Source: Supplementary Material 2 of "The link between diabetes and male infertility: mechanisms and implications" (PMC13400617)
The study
The authors recruited 39 men, diabetic or nondiabetic, with normal or abnormal semen by WHO criteria. They compared hormones, semen parameters, and apoptosis markers in the sperm.

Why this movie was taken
It is one of a set of example recordings of semen samples, made to check how the men were classified for fertility. It is a single panel of human spermatozoa in phase contrast, recorded with OCTAX EyeWare 2.2.2.318. No fluorescent marker is described, so grey levels show optical contrast only. The files do not say which donor or group this sample came from, or whether he was diabetic. No clock or scale bar is visible in the first and last frames, and the frame interval and magnification of the video are not stated. A long, thin, near-vertical line crosses the field; the paper does not identify it.

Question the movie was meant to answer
What are the density, shape and movement of the spermatozoa in this sample?

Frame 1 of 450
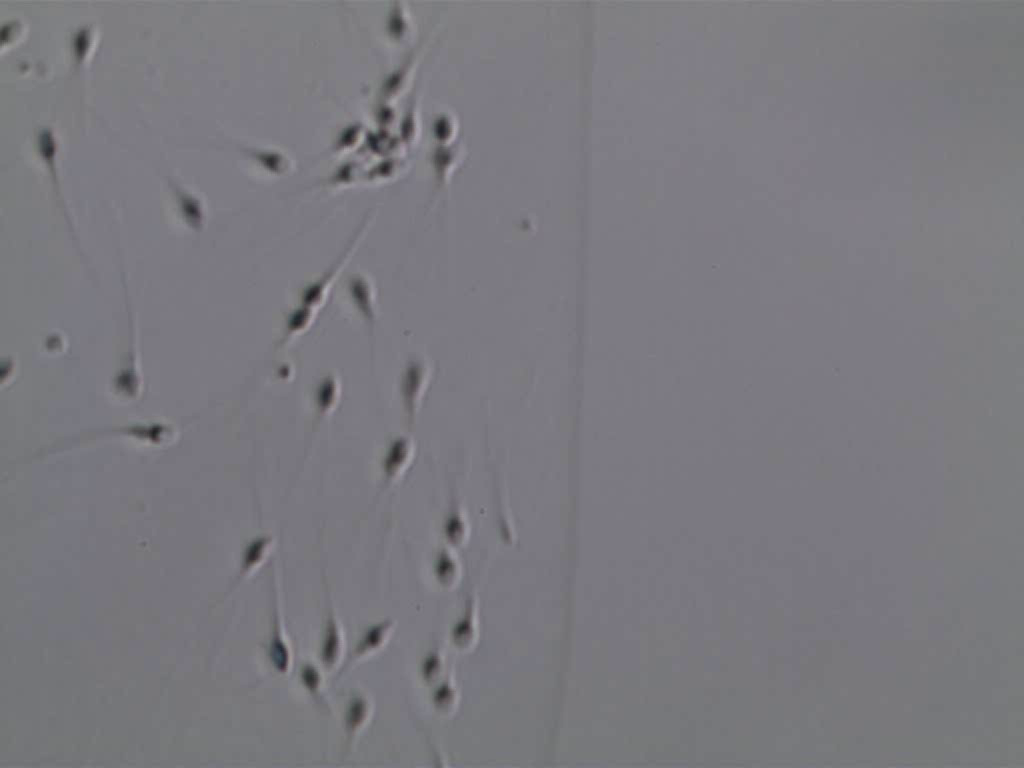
Human spermatozoa are stripped-down cells built to deliver a genome. Each head packs condensed chromatin beneath an acrosome, the midpiece carries mitochondria, and a long flagellum drives the cell. Dynein motors burn ATP to slide the flagellum's microtubules, and the resulting bends push the cell head-first. In other work, diabetes has been linked to oxidative damage, loss of mitochondrial function and apoptosis in sperm, any of which could weaken this drive. This recording tests the outcome directly: how many cells there are, how they are shaped and whether they swim. The donor's group is unknown.

Roughly thirty spermatozoa lie on one side of the long line, and the other side is essentially empty, so the line probably marks a physical boundary such as a fluid or chamber edge; local density therefore cannot stand for the whole sample. Most heads look oval, though focus and tilt limit any grading of shape. Several cells crowd together at their heads with tails pointing outward, which suggests agglutination or sticking to shared debris. Near the line, one tail ends in a very small tip, possibly a headless or pinhead sperm. Many flagella appear nearly straight, which could mean weak or absent beating, but one frame cannot show motility.

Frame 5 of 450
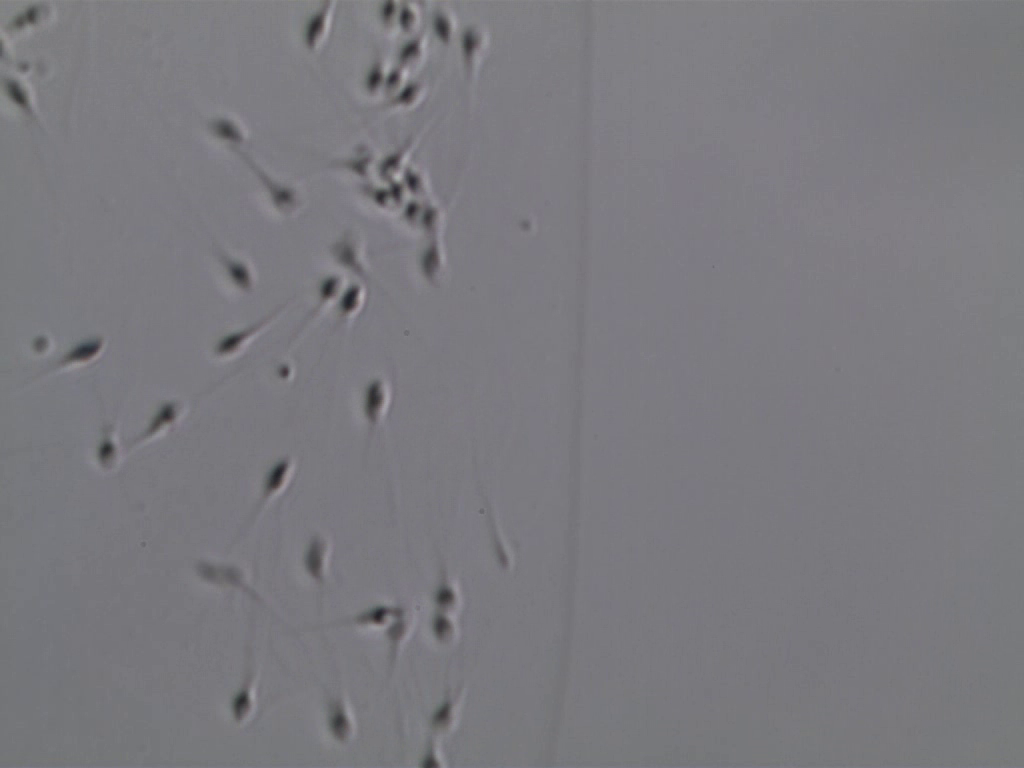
Many of these spermatozoa are alive and actively swimming, so their flagellar motors have ATP to spend. Neighbouring cells travel head-first in opposing directions, some advancing several head lengths in four frames, while the small round body among them stays put; bulk flow or stage movement cannot explain this. This corrects the earlier hint of weak beating: the nearly straight tails were single instants of the stroke. Several heads blur and sharpen as they go, probably because the cells roll or change depth. Speed cannot be graded without the frame interval and scale.

The head cluster shifts and loosens, with heads changing neighbours. That favours crowding or weak, reversible sticking over firm agglutination, though a sticky core may remain. The tail with the tiny tip also advances tip-first; known acephalic sperm can still swim because the motor lies in the flagellum, but nearby cells head the same way, so local drift is possible. No cell crosses the line, consistent with a physical boundary.

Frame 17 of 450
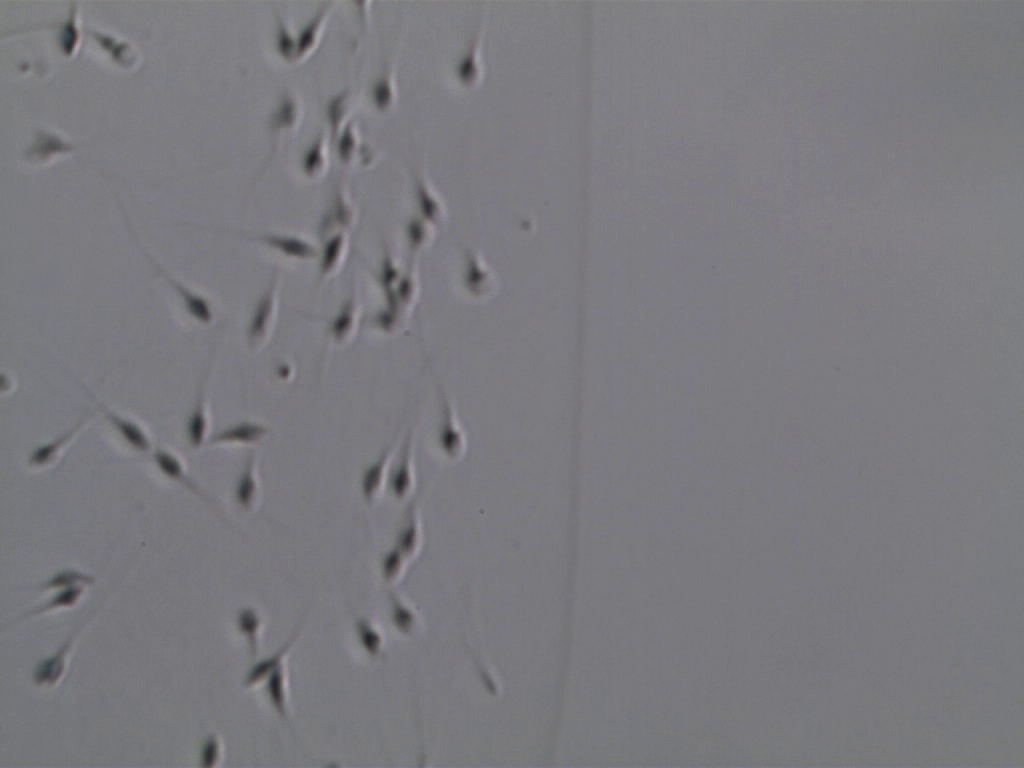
The crowd of spermatozoa has broken up under the cells' own propulsion. Its members strung into a loose chain, then mostly swam off as separate heads in a stream alongside the line, while small granular debris where they had gathered stayed behind. This weakens the idea of firm agglutination, since bound heads would have moved or stalled as one mass; brief crowding or weak contact fits better. Sperm are known to follow surfaces and edges, so the boundary may be steering this stream, though shared flow could add to it.

Motility is uneven. A nearly straight-tailed cell beside the stationary round body creeps forward across the stream while others cover several times its distance, so flagellar output or surface drag probably differs between cells. The tiny-tipped tail keeps advancing steadily tip-first past a fixed speck. That suits self-propulsion, but drift remains possible if the speck is stuck to the glass. No cell crosses the line.

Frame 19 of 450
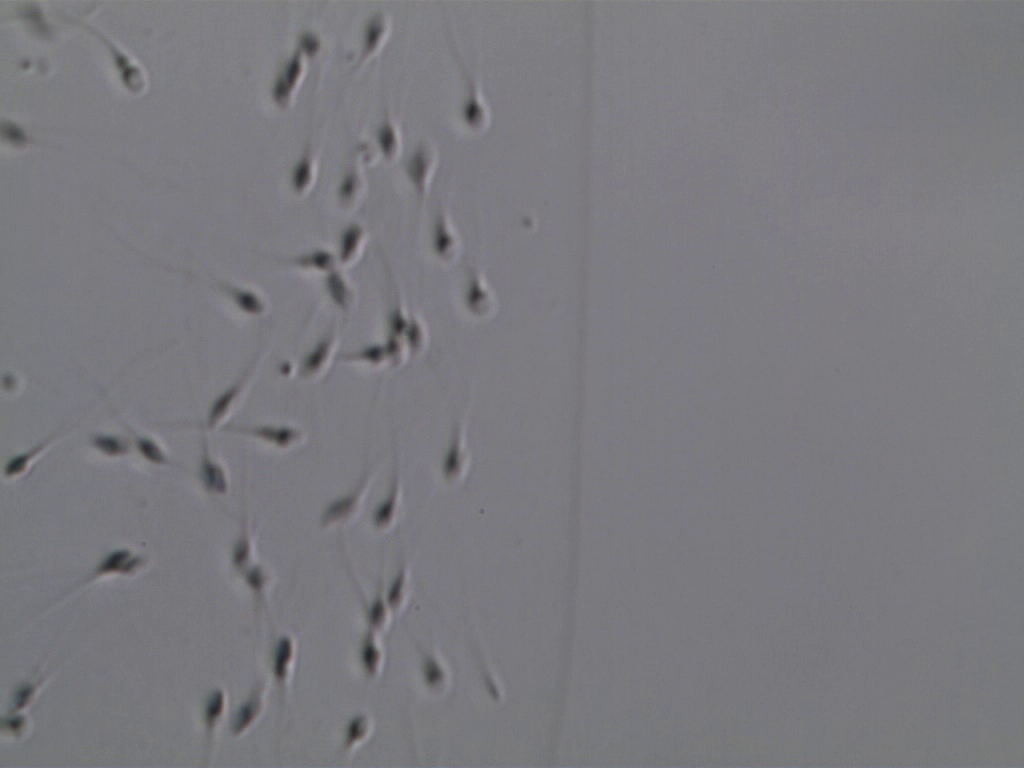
Close encounters between these spermatozoa mostly end in passing, so many heads do not bind firmly on contact. Near the stationary round body, two cells meet head-on, briefly overlap and reappear on each other's far side, still on course; the one heading away from the line covers about twice the other's distance. They probably slide over one another at slightly different depths. Below them, another opposed pair has just come head to head, and its outcome is not yet visible.

Beside the line, one cell separates from a neighbour and swims against the stream. Shared flow therefore cannot explain all movement there, although it may still help the cells going the other way.

The earlier account of a dispersed crowd needs qualifying: a compact trio advances with the stream and is joined by a fourth head. Weak adhesion could hold it, but so could shared heading over so short an interval. The tiny-tipped tail advances only slightly, and the line remains uncrossed.

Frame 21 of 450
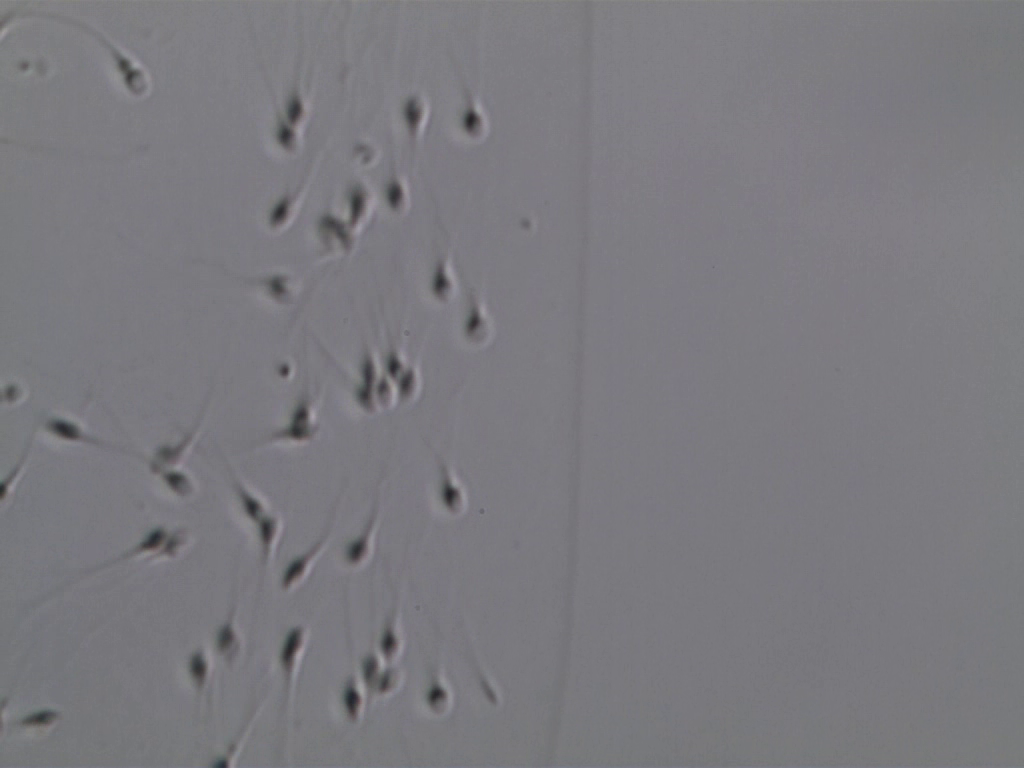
These spermatozoa keep swimming through close encounters, and contact now seems to change some courses as well as letting others pass. The opposed pair left unresolved below the stationary round body has separated, one cell continuing with the stream and the other against it. The against-stream cell then comes up to a new oncoming head.

The compact group near the line now holds five heads. The fourth, which arrived across the stream, has swung its tail around until it nearly parallels its neighbours. Crowded heads probably turned it by steric contact or hydrodynamic coupling; weak adhesion remains possible. A second group downstream gains an oncoming cell, so clusters can form when opposing paths collide.

Near the far corner, a cell barely advances while its long flagellum changes curvature, consistent with a nonprogressive beat. The tiny-tipped tail, after a steady run, has stopped dead while its tail still shifts slightly and neighbours in the same strip keep going. A shared current should have carried it on, so it has probably caught on the surface or lost effective drive. Most cells advance less in the second step, probably because frame timing is uneven.

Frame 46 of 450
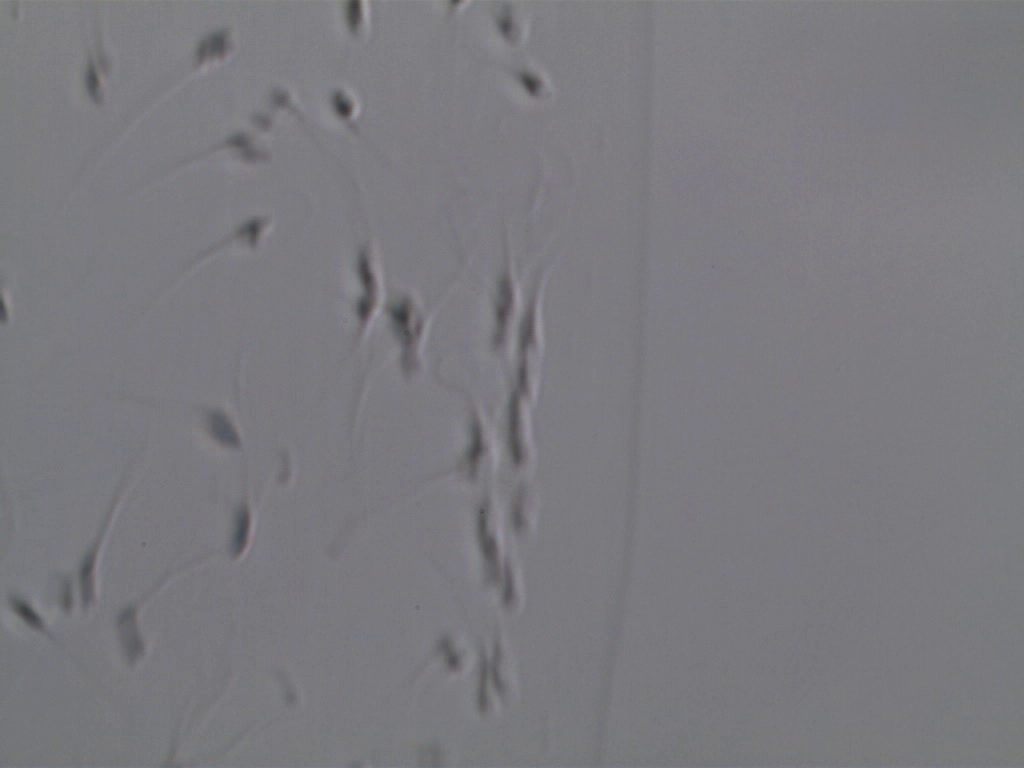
The spermatozoa remain confined to one side of the boundary along a newly viewed stretch, so the exclusion extends beyond the first field. The round body and debris slide together along the line, then pause, then slide again: the operator is moving the sample, so most displacement here is not swimming. The elongated heads in the current frame are motion smears and cannot be graded as tapered.

During the pause, the cells themselves keep moving while debris stays still. A tight trio of heads near the line gives way to a pair facing different directions, which favours brief crowding over firm agglutination, although identities are uncertain.

The outermost cells now form a loose file parallel to the line but stop several head lengths short, as they did before. Probably the fluid thins or a second, unseen edge blocks them. Tiny specks that do not shift with the sample lie in the optics and are poor landmarks, but the round body slides with the sample and had stood still until then. Measured against it, the tiny-tipped tail's earlier advance was real travel through a resting sample.

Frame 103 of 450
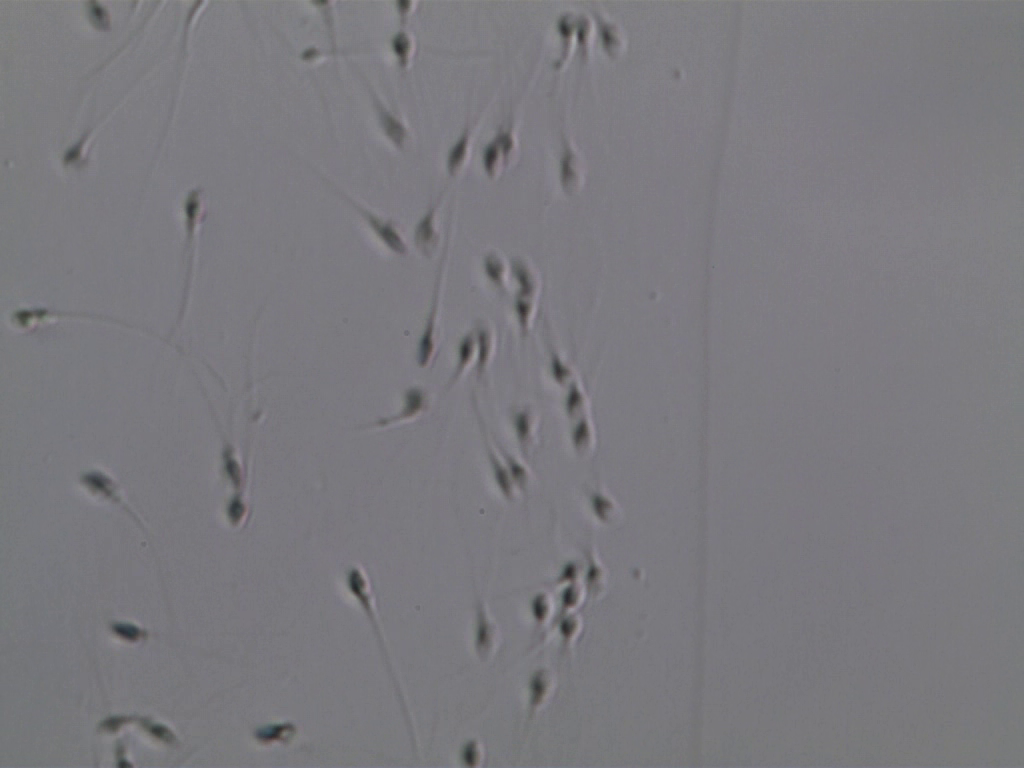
Motile spermatozoa gather densely along the margin without crossing it, and this newly viewed stretch repeats the pattern. The field now holds about forty-five heads, roughly half in a band beside the line, so local density varies and one view would misjudge the sample. In other work, sperm that meet a wall tend to follow it; heads here point both ways along the edge, which suggests two-way traffic. A row of small debris particles lies just outside the outermost cells, perhaps marking where the fluid film thins before the line.

Late in the interval this debris barely shifts, so swimming can be separated from sample movement. One cell with its tail held toward the line stays put with the debris, so it is nonprogressive or stuck. Another, probably the same bent-tailed cell throughout, advances head-first several head lengths toward the margin. Most sharply focused heads look oval. One tail ends in a tiny tip, a possible headless or pinhead form. The loose five- to six-head group faces mixed directions, favouring crowding, though weak adhesion remains possible.

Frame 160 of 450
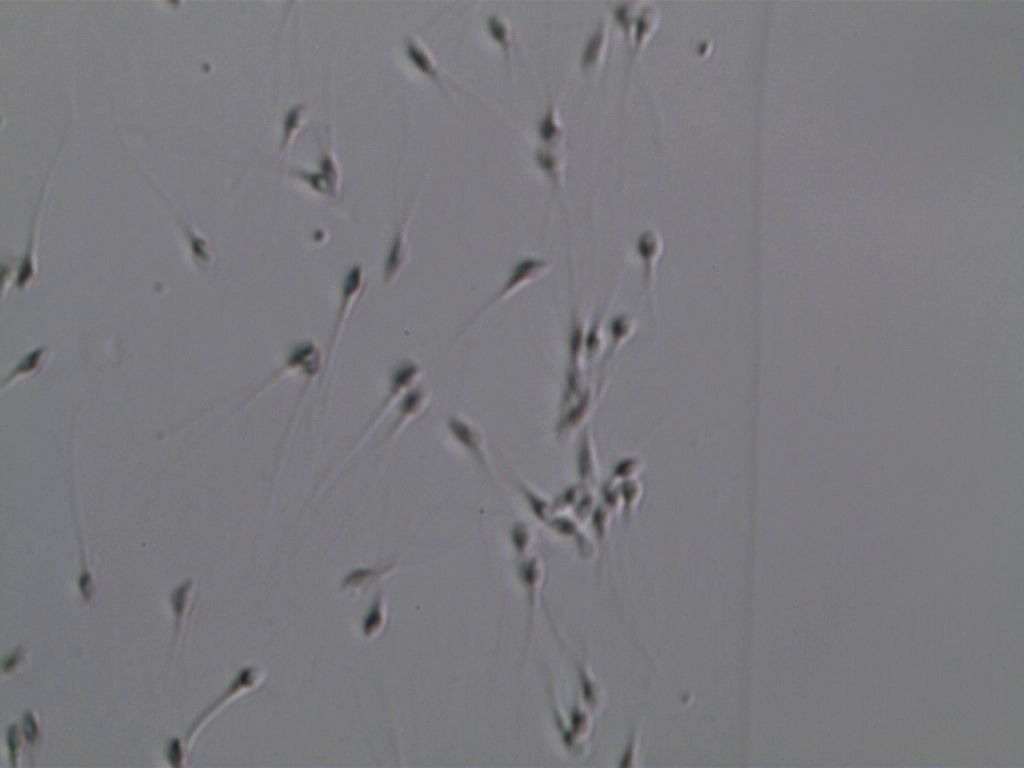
Swimming traffic, not a fixed population, sets the local sperm count. The sample holds still through much of this interval, yet the interior of one stretch nearly empties of motile cells and then refills. After the sample moves again, cells crowd beside the line, where the current field shows a compact knot of about ten heads facing mixed directions. Guidance along the margin plus steric blocking probably produces such crowds; weak adhesion is possible, and the cells still stop short of the line.

Motility is clearly uneven. A cell with a fixed, smoothly curved tail moves only with the sample, so it is immotile or stuck. The cell noted earlier with its tail toward the line also stays put while debris is still.

A tiny-tipped tail advances tip-first by about four head lengths past these stationary references, its bends changing. It is not the one that stalled near the line at the start, which left the view when the sample was moved. Its beating and steady travel make a strong case for self-propulsion of a pinhead or headless sperm, though far slower than most neighbours.

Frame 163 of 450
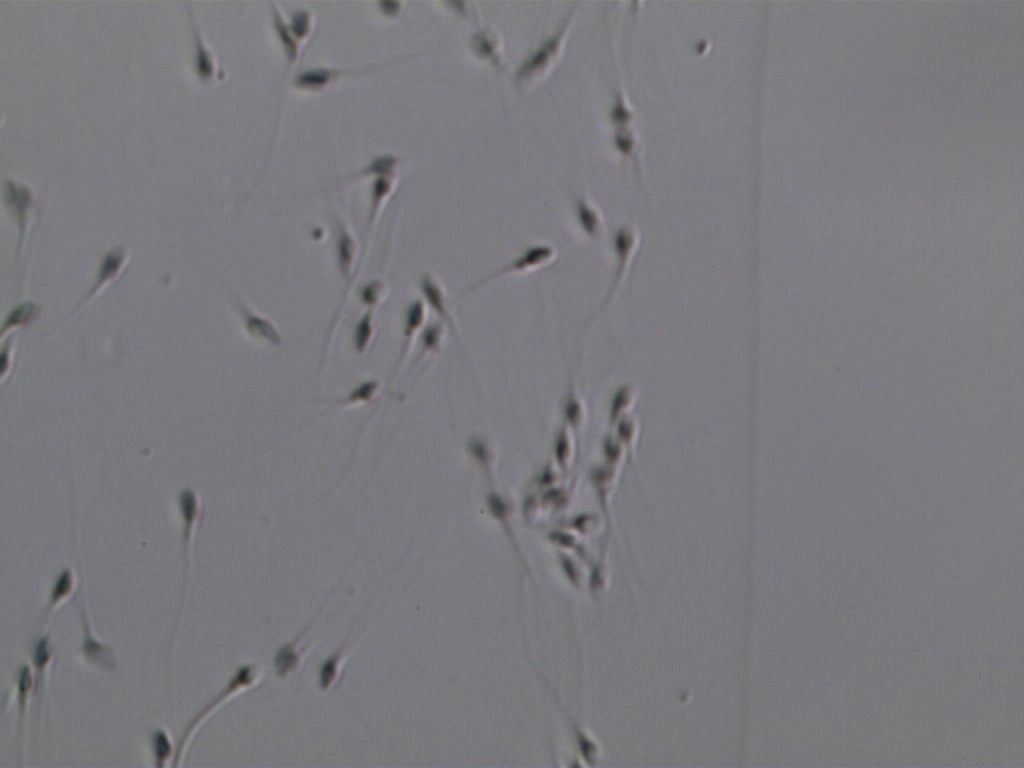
The knot beside the line is a junction of opposing sperm traffic rather than a firmly bound mass. The sample is still, with debris fixed, so these movements are swimming. A loose file of five or six cells enters the knot head-first, tails trailing behind. Four cells on the side nearer the line leave in the opposite direction, and another pair departs along the interior flank. By the current frame, two opposed files lie side by side, with a few heads still at the knot's far end. Edge-following probably funnels both streams into the same strip, where bodies slow one another; weak adhesion could hold the stragglers.

Propulsion varies even among neighbours. In the interior, two paired cells advance about two head lengths while a third overtakes them, covering roughly twice that. Nearby, another cell rocks its head and changes its tail shape with almost no advance, showing that its flagellum bends without effective progression, perhaps because the head is stuck. The fixed curved-tail cell remains immotile, and no cell crosses the line.

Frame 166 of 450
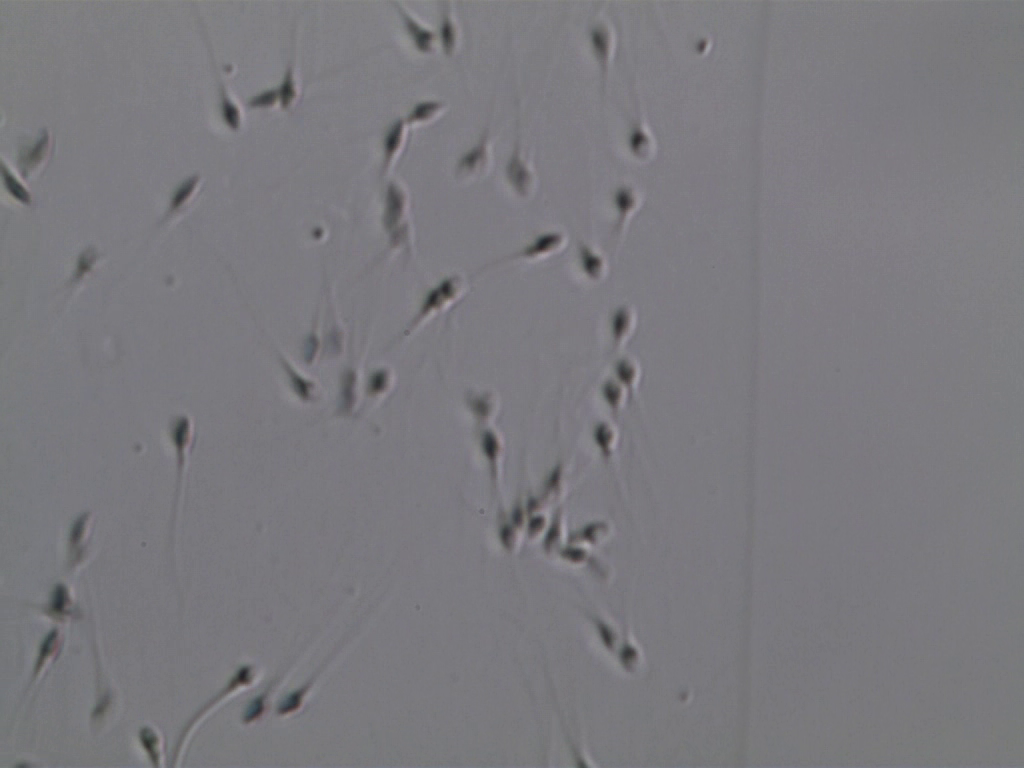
The traffic junction beside the line now acts as a bottleneck, still with no cell crossing. Debris stays fixed, so these displacements are swimming. The outbound group of four moves away along the margin and spaces out, its leading cell covering about twice the distance of its last, as expected of individually swimming cells rather than a bound raft. The inbound file closes up into about eight heads. A pair at the knot's far end swims clear, but two heads at its exit barely advance. They are probably stuck or crowded, and seem to hold up the cells behind them, so weak local adhesion gains some support.

Upstream, two opposed pairs pass cleanly. In one, nearly touching heads slip aside and separate, the outbound cell covering more than twice its partner's distance. Contact alone therefore does not trap these sperm. In the interior, a straight-tailed cell gains only about half a head length while others advance two or more, adding to the evidence for uneven propulsion.

